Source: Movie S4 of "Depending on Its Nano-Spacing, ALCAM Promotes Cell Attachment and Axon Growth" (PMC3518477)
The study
The authors culture dissociated dorsal root ganglion cells from embryonic day 9 chick embryos on glass coated with proteins, or on gold nanodot patterns that present ALCAM at defined spacings. They test how the substrate affects cell attachment, axons and growth cones (the sensory tips of axons).

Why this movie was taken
It is one of five growth cone movies, one per substrate (three ALCAM nanopatterns, PLL/ALCAM-coated glass, PLL-coated glass). This one shows a growth cone on a conventional coverslip coated with poly-L-lysine (PLL) and ALCAM, with no nanopattern. Single panel, phase contrast, 63× objective, grey levels only, no fluorescent marker. Filming began after 1 day in culture; one image every 10 s for 1 h (361 frames), playback 5 frames/s. No clock, label or scale bar is seen in the first and last frames.

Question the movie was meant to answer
How do the position, shape and protrusions of a growth cone change over an hour on this coated glass?

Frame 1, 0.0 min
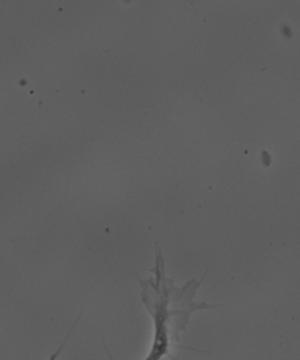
A sensory axon from a chick dorsal root ganglion is exploring open, coated glass with its growth cone, the motile tip that pulls and steers the axon. In growth cones generally, microtubules carry organelles and membrane into a thick central region, while actin polymerizing at the front pushes out flat lamellipodial veils and finger-like filopodia. Myosin draws that actin rearward, and when adhesion receptors couple the flow to the substrate, the pull becomes traction and the edge can advance. Here the glass offers two kinds of grip: PLL holds the negatively charged cell surface nonspecifically, while coated ALCAM can bind ALCAM on the axon. The hour of filming tests how far this mixed adhesion lets the cone advance and remodel.

At the start the cone is spread and polarized. The dense, granular axon shaft, probably packed with organelles, narrows into a leading spike pointing away from the shaft, and thin veils fan out on both flanks, the broader one bearing pointed, filopodium-like extensions. The veils' faint phase contrast fits very thin, flattened cytoplasm, suggesting good attachment. Several directions are therefore being probed at once, with the forward spike furthest out. A separate fine process lies nearby, its origin out of view. A single frame cannot show whether any protrusion is growing or retracting.

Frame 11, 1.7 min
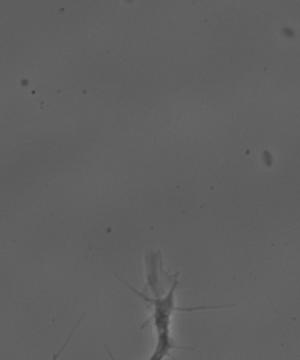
The growth cone is remodelling its whole periphery within seconds while making little net advance. The flank veil first swells into a smooth fan between the leading spike and a side filopodium, broadest near 0.5 min. It breaks into dark ribs by about 1.0 min, reopens as a scalloped fan at 1.3–1.5 min, and by 1.7 min only a narrow forward veil remains. One side filopodium persists through this and ends up longer, while another appears on the opposite flank late in the interval.

Fan growth fits a burst of branched actin assembly. The ribs are probably veil membrane folding or lifting along actin bundles as rearward flow and myosin pull outpace polymerization. The granular core meanwhile keeps roughly its place, its sharper halo suggesting a thicker, less spread neck. Protrusion is therefore not yet being consolidated by the organelle-rich core moving in.

The first note inferred good attachment from thin veils; such quick withdrawal suggests their grip was only transient. The leading spike was also short-lived.

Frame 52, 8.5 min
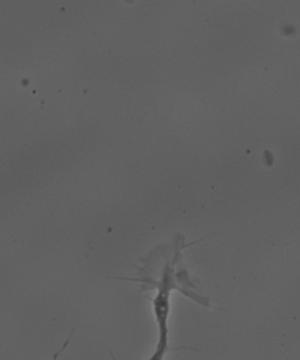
The growth cone keeps rebuilding its actin-rich periphery while its organelle-rich core already follows, moving forward by about two axon widths. By 2.8 min the forward veil has given way to narrow dark ribs. A fan reopens at 4.0 min, is short and ribbed again at 5.0 min, then gives way to broad, very faint veils that flank a forward spike by 7.3 min. Repeated spreading and folding over a minute or two suggests that polymerization and myosin-driven retraction alternate, with adhesion rarely holding an edge for long.

One flank repeatedly produces a side protrusion, thread-like at 6.2 min and a flattened, backward-angled blade by 8.5 min, perhaps because actin bundles or adhesions persist at its base.

Round, phase-bright vacuoles become prominent in the core, possibly membrane and fluid taken up during ruffling. They move forward until about 4.5 min, pause, then step forward again after 7.5 min, as a dark wedge reaches into the veil base and the shaft behind slims. The core is therefore claiming ground although no single veil lasts, probably because microtubules and organelles enter whenever some part of the periphery holds.

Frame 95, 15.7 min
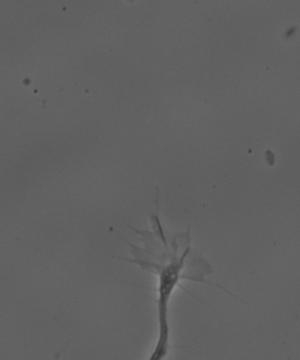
The growth cone continues to advance: its organelle-rich core has moved into territory that was veil at 8.5 min, and the wide neck behind it has narrowed into an even shaft. Microtubules and organelles probably enter the base as the membrane behind contracts around them. Most of the vacuole-bearing core shifts forward, though one vacuole lies further back in the shaft at 14.5 min.

The route includes a near collapse. By 9.7 min the veils have folded against a thick, dark front; a brief reopening at 10.0–10.3 min fails, and by 10.8 min the cone is a fork of two narrow arms, probably because contraction outpaced actin assembly. One arm's tip lies at a small particle fixed to the glass from about 10 to 12.5 min, which may have held it out. Veils then reopen between ribs from 12.0 min into a broad fan by 14.5 min, so the loss of spreading was reversible. Neither arm became a lasting branch.

By 15.7 min a thin filopodium reaches well ahead of the fan. The backward-angled blade has been replaced by thread-like side filopodia. The neighbouring process has largely left view, probably by retracting.

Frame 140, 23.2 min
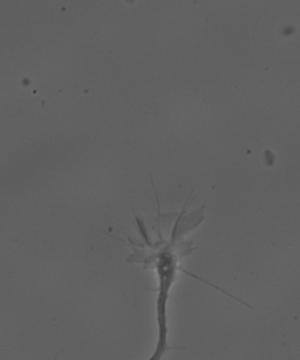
The growth cone tests a sideways route, abandons it, and resumes slow forward advance. The flank veil folds into long arms by 17.0 min. One lies across a fixed particle until about 17.5 min, then swings clear and curls into a hook by 18.2 min, as if its tip had lost its grip there. On the opposite flank the filopodia thicken, and by 19.3 min the vacuole-bearing core bulges into the base of a stout side process. Cytoplasm, perhaps with microtubules, probably entered it as a candidate branch. By 20.7 min it has thinned to a thread and the bulge has shrunk, so the branch was not stabilized.

Veils then reopen ahead, while a dark, bright-edged ruffle beside the core at 20.7 min suggests membrane lifting off the glass. By 23.2 min the core sits slightly forward of its 15.7 min position, behind a ribbed fan. The bowed side thread straightens and shortens until about 22.2 min; a dark blade then folds down along its line and narrows into the straight filopodium seen at 23.2 min. It was therefore rebuilt, rather than kept as a tether. On the other flank, a filopodium has touched the particle since about 19.5 min while veils opened and folded beside it, so some filopodial grip does seem to outlast veil adhesion.

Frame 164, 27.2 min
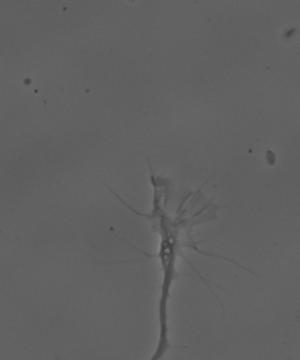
The growth cone converts a round of veil folding into forward extension, and its core follows. The flank veil spreads at 23.8 min, then by 24.5 min crumples into a loop-edged ruffle, as if its margin had lifted and curled. New veils open ahead by 25.2 min and form a broad fan at 25.8 min. This fan then narrows into a dark forward stalk, which by 27.2 min carries a small veil at its tip while ribbed veils persist on one flank. The core has advanced modestly, and dark cytoplasm now reaches from it into the stalk's base. Microtubules and organelles may be entering this path, although folded membrane would also look dark.

More vacuoles crowd the core after the ruffle, which fits fluid uptake, but none is seen forming from it.

The straight side filopodium thins and fades by about 25 min. A forked flank process then gives rise to a slack, curved thread. On the opposite flank, however, the filopodium that reached the fixed particle keeps its tip there throughout, while the core moves past its base. Filopodial grip therefore differs greatly from one filopodium to the next.

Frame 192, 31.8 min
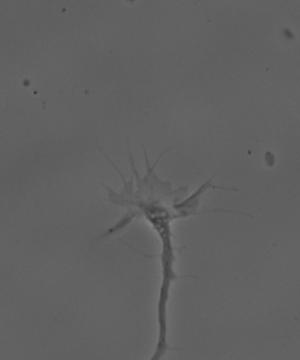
The growth cone takes its clearest step forward since 15.7 min, as its organelle-rich core moves into former veil territory and widens at the fan's base. The outer veil margin gains little, so this is mainly consolidation: microtubules and organelles probably push into ground already explored while the neck contracts behind them.

The forward stalk does not become the path, as suggested at 27.2 min. By 28.0 min it is replaced by veils and a stalk leaning toward one flank, then by a broad webbed fan at 28.7 min. This fan ruffles at its base, folds into arms and loops by 30.3 min, and reopens by 31.0 min. The core keeps advancing through the folding, so veil retraction does not cancel the gain.

As the looped folds close at 30.3 min, a bright spot appears within them at the core's front, and 10 s later a large bright compartment occupies that place. A closing ruffle that trapped fluid would look like this, although phase contrast cannot prove uptake. The compartment then flattens and many small vacuoles crowd around it.

The long rear filopodia shorten to stubs or faint threads, as expected where neck becomes shaft; the one at the fixed particle loses contact by about 31 min. By 31.8 min filopodia radiate ahead, while folded blades flank the fan.

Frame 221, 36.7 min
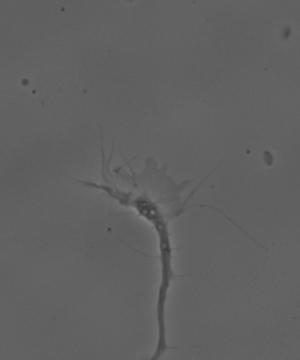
The growth cone starts to turn: its organelle-rich core moves sideways and slightly forward, and the axon bends just behind it. The forward fan is broad at 32.7 min and ribbed by 33.5 min, and active veils then concentrate on one flank. The opposite flank loses its broad, folded membrane and draws out into long, thin filopodia by 35.0 min. Traction probably became stronger on the veil-bearing side, letting microtubules and organelles bend toward it. Unequal contraction could also swing the core.

The turn is not yet settled. By 36.7 min the favoured flank has folded into a stout, tapered arm, while a new smooth veil opens ahead and toward the opposite side, reaching the base of the remaining threads. Those threads may be footholds for renewed spreading.

Vacuoles spread back along the neck, with a few large ones left in the core, so they do not simply travel with its front. The backward blade of 31.8 min disappears within a minute, leaving no branch.

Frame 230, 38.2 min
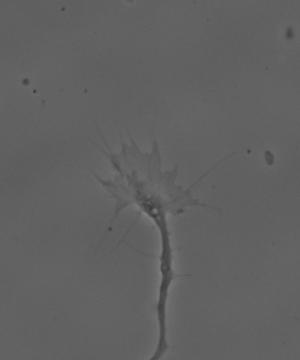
The growth cone reopens its search across a wide arc, and the turn stays unresolved. The stout flank arm is gone within 20 s, while a dark, straight bundle stands further forward; the arm may have swung there or been replaced. A faint veil spreads on the vacated flank by 37.3 min, then gives way to radiating filopodia, some pointing backward, by 37.7 min. The smooth opposite veil also breaks into ribs. By 38.2 min membrane has refilled the spaces between forward spikes, forming a scalloped fan, as expected if actin bundles frame renewed branched assembly. The organelle-rich core barely advances and the bend persists, so microtubules have probably not committed to a new path.

On the flank opposite the arm, the slack thread shortens as a straighter filopodium lengthens, so the footholds turn over separately. One vacuole moves steadily rearward along the axon shaft, consistent with dynein-driven retrograde transport, which would help explain the spread of vacuoles along the neck noted earlier.

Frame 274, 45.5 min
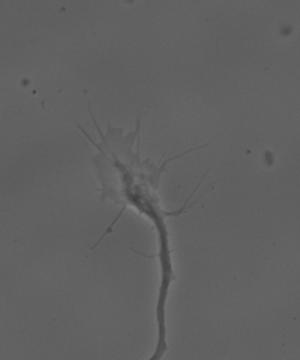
The growth cone begins to consolidate its turn, as dense cytoplasm extends from the core into the forward fan, in line with the axon's bend. For most of the interval the core only shifts slightly while its periphery folds and reopens. The fan shrinks to dark spikes by 39.3 min and respreads by 40.7 min. The flank outside the bend then folds, ending as a looped ruffle at 44.3 min. Within about the next minute, a dark wedge pushes forward and veils reopen ahead and on the favoured flank. Microtubules and organelles probably follow actin bundles into this path, although folded membrane may contribute to the dark wedge.

The core's bright vacuoles are clear until 45.2 min and blurred or lost within 10–20 s. So abrupt a loss of all of them points to a change of focus or depth, rather than to shrinkage or transport.

Rear-flank filopodia touch or cross the fixed particle from about 38.5 min onward. A thick, folded arm lies beside it at 41.2 min and draws back by about 42 min, leaving a straight filopodium that extends past it, without visibly pulling it. The contact thus persists while the membrane around it turns over.

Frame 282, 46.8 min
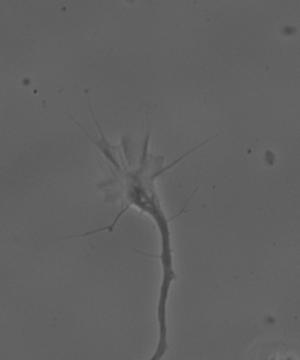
The growth cone does not hold the path it seemed to be consolidating. The dense wedge ahead of the core narrows into a stalk by 46.3 min and is largely gone by 46.8 min, while the core stays in place and the axon keeps its bend. The wedge was therefore probably folded membrane or a brief cytoplasmic incursion, rather than the stable microtubule entry suggested at 45.5 min. Veils fold into separate ribs by 46.0 min, then refill between the forward spikes.

Vacuoles are clear again in the core within 15–30 s, so their earlier loss probably reflected focus or movement in depth.

On the rear flank, a veil spreads beside the fixed particle at 46.0 min and collapses into a thin process, which by 46.8 min bends sharply at the particle. The particle probably acts as an adhesive pivot, still without visibly moving. On the opposite flank, the forward filopodium straightens, as if under tension, while the slack one behind it thins and shortens.

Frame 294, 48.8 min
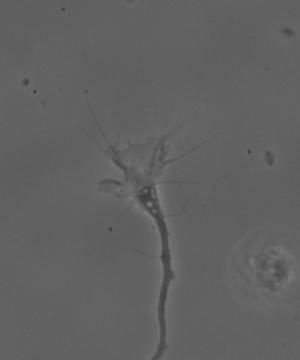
The growth cone is losing part of its turn. Its vacuole-bearing core swings back by about one axon width, with no clear forward gain, and the axon bend behind it opens. The likely cause is a shift in the balance of tension toward the flank away from the particle, where a long filopodium lies straight and veils reopen. The rear-flank process still joins the core to the fixed particle as the swing gets under way. It straightens past the particle and is thick at 47.5 min, when about half of the swing is done, as expected of a tether being stretched. It slims and shortens to end at the particle by 47.8 min, and is a barely visible thread near 48.3 min, after most of the swing. By 48.7 min the thread is seen again along the same line, so contact was probably not lost. Loosening of this tether may have let the swing finish, but it did not start it. The particle never moves.

Ahead, veils draw into long, looped arms by 47.8 min, then respread into a scalloped fan between two flanking arms by 48.8 min. Actin assembly has therefore recovered, but microtubules have probably not fixed a direction.

A rounded, out-of-focus cell or cell fragment drifts nearby, without visible contact.

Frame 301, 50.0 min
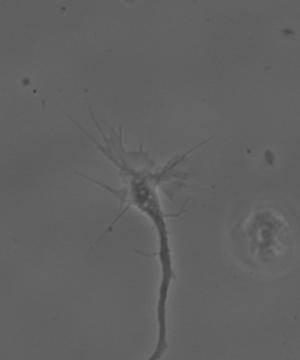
The growth cone briefly splits its search between two directions, then reopens the ground between them without choosing either. From 49.0 to 49.7 min the central fan folds away, leaving a webbed arm on the particle-side flank and a triangular veil on the opposite one. By 49.8 min a dark ruffle lines the cleft, and the core tapers into the particle-side arm. Contraction probably cleared the middle while actin bundles held the arms out, and organelles or microtubules may have begun entering one. By 50.0 min the core is blunt again and a small veil has regrown in the cleft, so the fork was transient, as at 10.8 min.

On the rear flank the faint, straight thread stays at the fixed particle throughout, then darkens and extends past it by 50.0 min, probably as actin is added along a contact already held. The core has shifted slightly back toward that flank, but it was already leaning that way before the thread thickened, so pull from the arm is as likely a cause.

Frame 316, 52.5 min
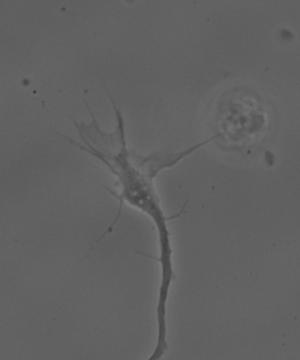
The growth cone redirects its cytoplasm toward the particle-side flank, renewing the leaning turn it had partly lost. Branched actin assembly probably first refills the cleft: by 50.3 min veils reopen ahead, and by 50.8 min they form a broad, scalloped fan. From 51.3 min the fan folds into ribs and arms. By 52.5 min a veil is held between two arms on the particle side, while dense, granular cytoplasm tapers forward from the core toward their base. Microtubules may be entering with it, but the vacuoles barely advance, and a similar wedge retreated at 46.8 min, so consolidation is unproven.

The opposite flank keeps one long arm, rod-like at 52.0 min and webbed at its base by 52.5 min. Its tip meets the edge of the drifting, out-of-focus cell or fragment, which has moved toward an arm already pointing that way. The drifter does not visibly stop, so overlap at different heights is as likely as contact.

Near the rear, the thin process keeps its contact with the fixed particle but is now bowed, so it is probably under little tension.

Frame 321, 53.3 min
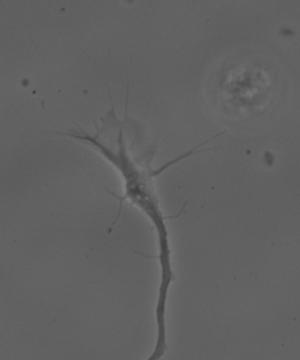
The growth cone pushes dense cytoplasm further into its particle-side lead, strengthening the case for a turn without settling it. The veil between the two leading arms folds into narrow ribs by 52.8 min, while branched actin assembly opens a new veil beside the core. By 53.2 min this veil has become a scalloped fan reaching toward the opposite arm. Ten seconds later it is fainter and smaller, and the particle-side arm is thick and curved, its dark base continuous with the core. Microtubules may be entering there, but the vacuoles edge only slightly forward and folded membrane could add to the density.

The opposite arm splays into several strands by 52.8 min, then is drawn back into one dark rod, as expected of bundled filopodia linked by membrane. The drifting cell or fragment moves away without pulling the arm along, so any contact was weak, or the two merely overlapped. The rear process still ends at the fixed particle.

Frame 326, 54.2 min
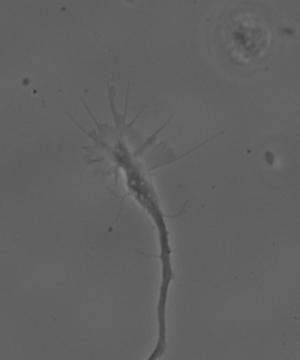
The growth cone keeps its turned lead while trading the single thick arm for broad probing, so the case for the turn strengthens. From 53.5 min the particle-side arm splays into ribs. A smooth veil opens along its rear edge by 53.8 min, then breaks into short filopodia by 54.2 min. Through this the dense cytoplasm stays put, ending in a blunt, granular tip at the fan's base. That fits organelles, and probably microtubules, occupying the lead rather than folded membrane alone, although the vacuoles gain little.

The opposite arm thins to one filopodium while its tip stays almost still, so it is probably anchored to the glass. The drifting cell or fragment keeps moving away, which argues against a firm link. By 54.0 min a veil spans from this filopodium to a new one beside it, as if branched actin assembly were filling between held bundles.

The rear process thins until it is barely detectable at the fixed particle. Over the same half-minute or so the core's rear edge on that side draws slightly inward. Release of a weak pull could do this, but so could contraction of the rear of the core as it begins to become neck.

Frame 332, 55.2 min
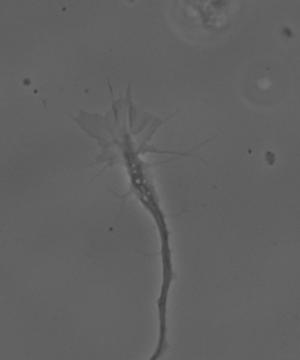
The growth cone partly straightens its lead and gains a little ground, though the lead still leans toward the particle side. Dense granular cytoplasm tapers more directly ahead than at 54.2 min, and bright vacuoles reach slightly further forward within it. This supports organelle entry, probably along microtubules, with the exact heading still being adjusted.

The adjustment follows another round of folding. By 54.5 min veils on both flanks collapse into dark ribs. A fan then opens ahead from 54.7 min and is broad and scalloped by 55.0 min, consistent with renewed branched actin assembly. By 55.2 min ribs divide it, leaving a smooth veil on the particle side.

On the opposite flank, a folded arm swings outward and rearward by 54.8 min, probably carried by retrograde flow or contraction. The long filopodium beside it keeps its tip nearly still while the drifting cell or fragment leaves view, further supporting attachment to the glass.

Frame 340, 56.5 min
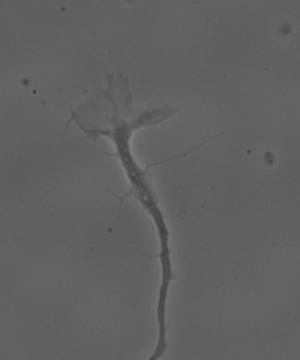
The growth cone converts explored ground into new axon: dense, granular cytoplasm fills the base of the former fan, while the flanks behind it draw in to a smooth neck. Organelles, probably with microtubules, occupy this segment as the cortex contracts around it. The advance supports the entry proposed at 55.2 min and keeps the particle-side lean. The vacuoles mostly stay behind and look smaller and dimmer by 56.3 min, perhaps shrinking or leaving focus.

Folding again precedes this gain. By 55.7 min the veils collapse into ribs, leaving dark blades on both flanks at 55.8 min. Veils then reopen ahead from 56.0 min as the blades swing outward and rearward, fitting renewed actin assembly at the front and retrograde flow or contraction at the sides.

The opposite flank's stout rod disappears, leaving a thin, straight filopodium rooted in the new neck. The membrane peaks at its base, suggesting tension.

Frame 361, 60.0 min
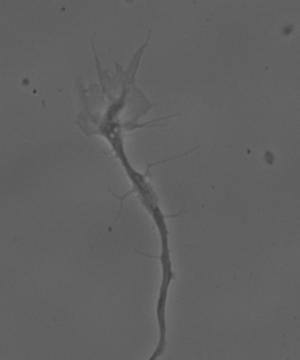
The growth cone re-forms its organelle-rich core at the front of the newly built axon, making the latest advance look consolidated. Some bright vacuoles move forward from about 57 min and gather there by 58.3 min, while others stay in a swelling left at the former core; the neck between narrows sharply. Organelle transport, probably along microtubules, and cortical contraction likely act together. Part of the vacuole population that lagged at 56.5 min has thus caught up.

The periphery meanwhile cycles again: veils reduce to radiating filopodia by 57.3 min, respread from 57.7 to 58.3 min, and a ring-shaped ruffle lifts beside the core at 59.3 min. The vacuoles were already present, so this ruffle did not produce them. By 60.0 min it is gone, and a dark wedge points away from the particle side; similar wedges retreated, so the next heading is open. The opposite-flank filopodium keeps its base but ends shorter.

Over the hour, the cone repeatedly lost and rebuilt its protrusions, yet the core advanced in steps and the axon kept a bend. Without the other substrates, this cannot be attributed to ALCAM.

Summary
The growth cone advances by letting an unstable, actin-rich periphery explore while a slower, organelle-rich core claims some of the explored ground. Veils and filopodia probably reflect actin assembly, and folding reflects retrograde flow and myosin contraction; none of these was labelled. At 0 min a spread cone has a wide neck. Its veils remodel within seconds to minutes, yet the core already moves forward in the first 8.5 min and has entered former veil territory by 15.7 min, as the neck narrows into axon. Advance slows from about 16 to 24 min, around an abandoned side process at 19–21 min, and resumes by 31.8 min. The core swings sideways by 36.7 min, bending the axon. Between about 36 and 53 min it makes only about a tenth of the hour's advance while it reorients, and from 46.3 to 48.8 min it loses part of the turn. From 53 to 60 min it makes nearly a third of the hour's advance, re-forming at the front of new axon and leaving a swelling at the old core.

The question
The movie answers descriptively for this one cone, but only partly for the substrate. Position: the core advances by more than half the field's length, in unequal steps, and the axon acquires a lasting bend (compare 0, 27.2, 45.5, 53.3 and 60.0 min). Shape: it cycles between broad fan, ribbed fan and fork, while the neck repeatedly contracts into shaft. Protrusions: most veils fold within a minute or two, but contact between filopodia and one fixed particle lasts about 11 min (19.5–31 min) and about 15 min (38–53 min). Speed and areas cannot be stated in absolute units without a scale bar. In the PLL-only companion movie one cone also advances, with conspicuous filopodia, forks and fans, so the effect of ALCAM needs more cones per substrate.

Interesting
First, the finished shaft stays put as the tip advances: its kink and a fine side process hold their places from about 30 to 60 min. The shaft of the PLL-only cone does the same, so ALCAM is not required. In other work on chick sensory neurons, axonal material near the growth cone moves forward in bulk, and less so further back, as expected from friction with the substrate [PMC5544698]. Here surface processes may be held while the interior moves. I am confident of the stationarity, less of the cause. Tracking docked mitochondria or photobleached tubulin together with surface beads, on PLL with and without ALCAM, would test it.

Second, filopodial grip and steering did not line up simply. The core began to swing away from the particle at 46.3 min, while its tether there was still attached; half the swing was done when the tether was thick at 47.5 min, before it slimmed. When contact faded after 53.4 min, the core's rear edge drew inward, but the core was also becoming neck. The tether may therefore resist turning rather than drive it. Confidence is low. In rat sensory neurons, traction peaks lie on the growth cone's sides and fluctuate as adhesions turn over [PMC4624864], so pull from many sites is a strong alternative. Laser-cutting filopodia, with traction force imaging, would test this.

Third, bright vacuoles persist and tend to follow the core, though one moved steadily rearward at about 36–38 min and some stayed in the old core at the end. A large one appeared at the core's front within 10 s of looped folds closing there at 30.3–30.5 min, as expected of a macropinosome. Confidence is low to moderate: it is one event, and other ruffles left no vacuole. Fluid-phase dextran uptake and macropinocytosis inhibitors would test their origin.

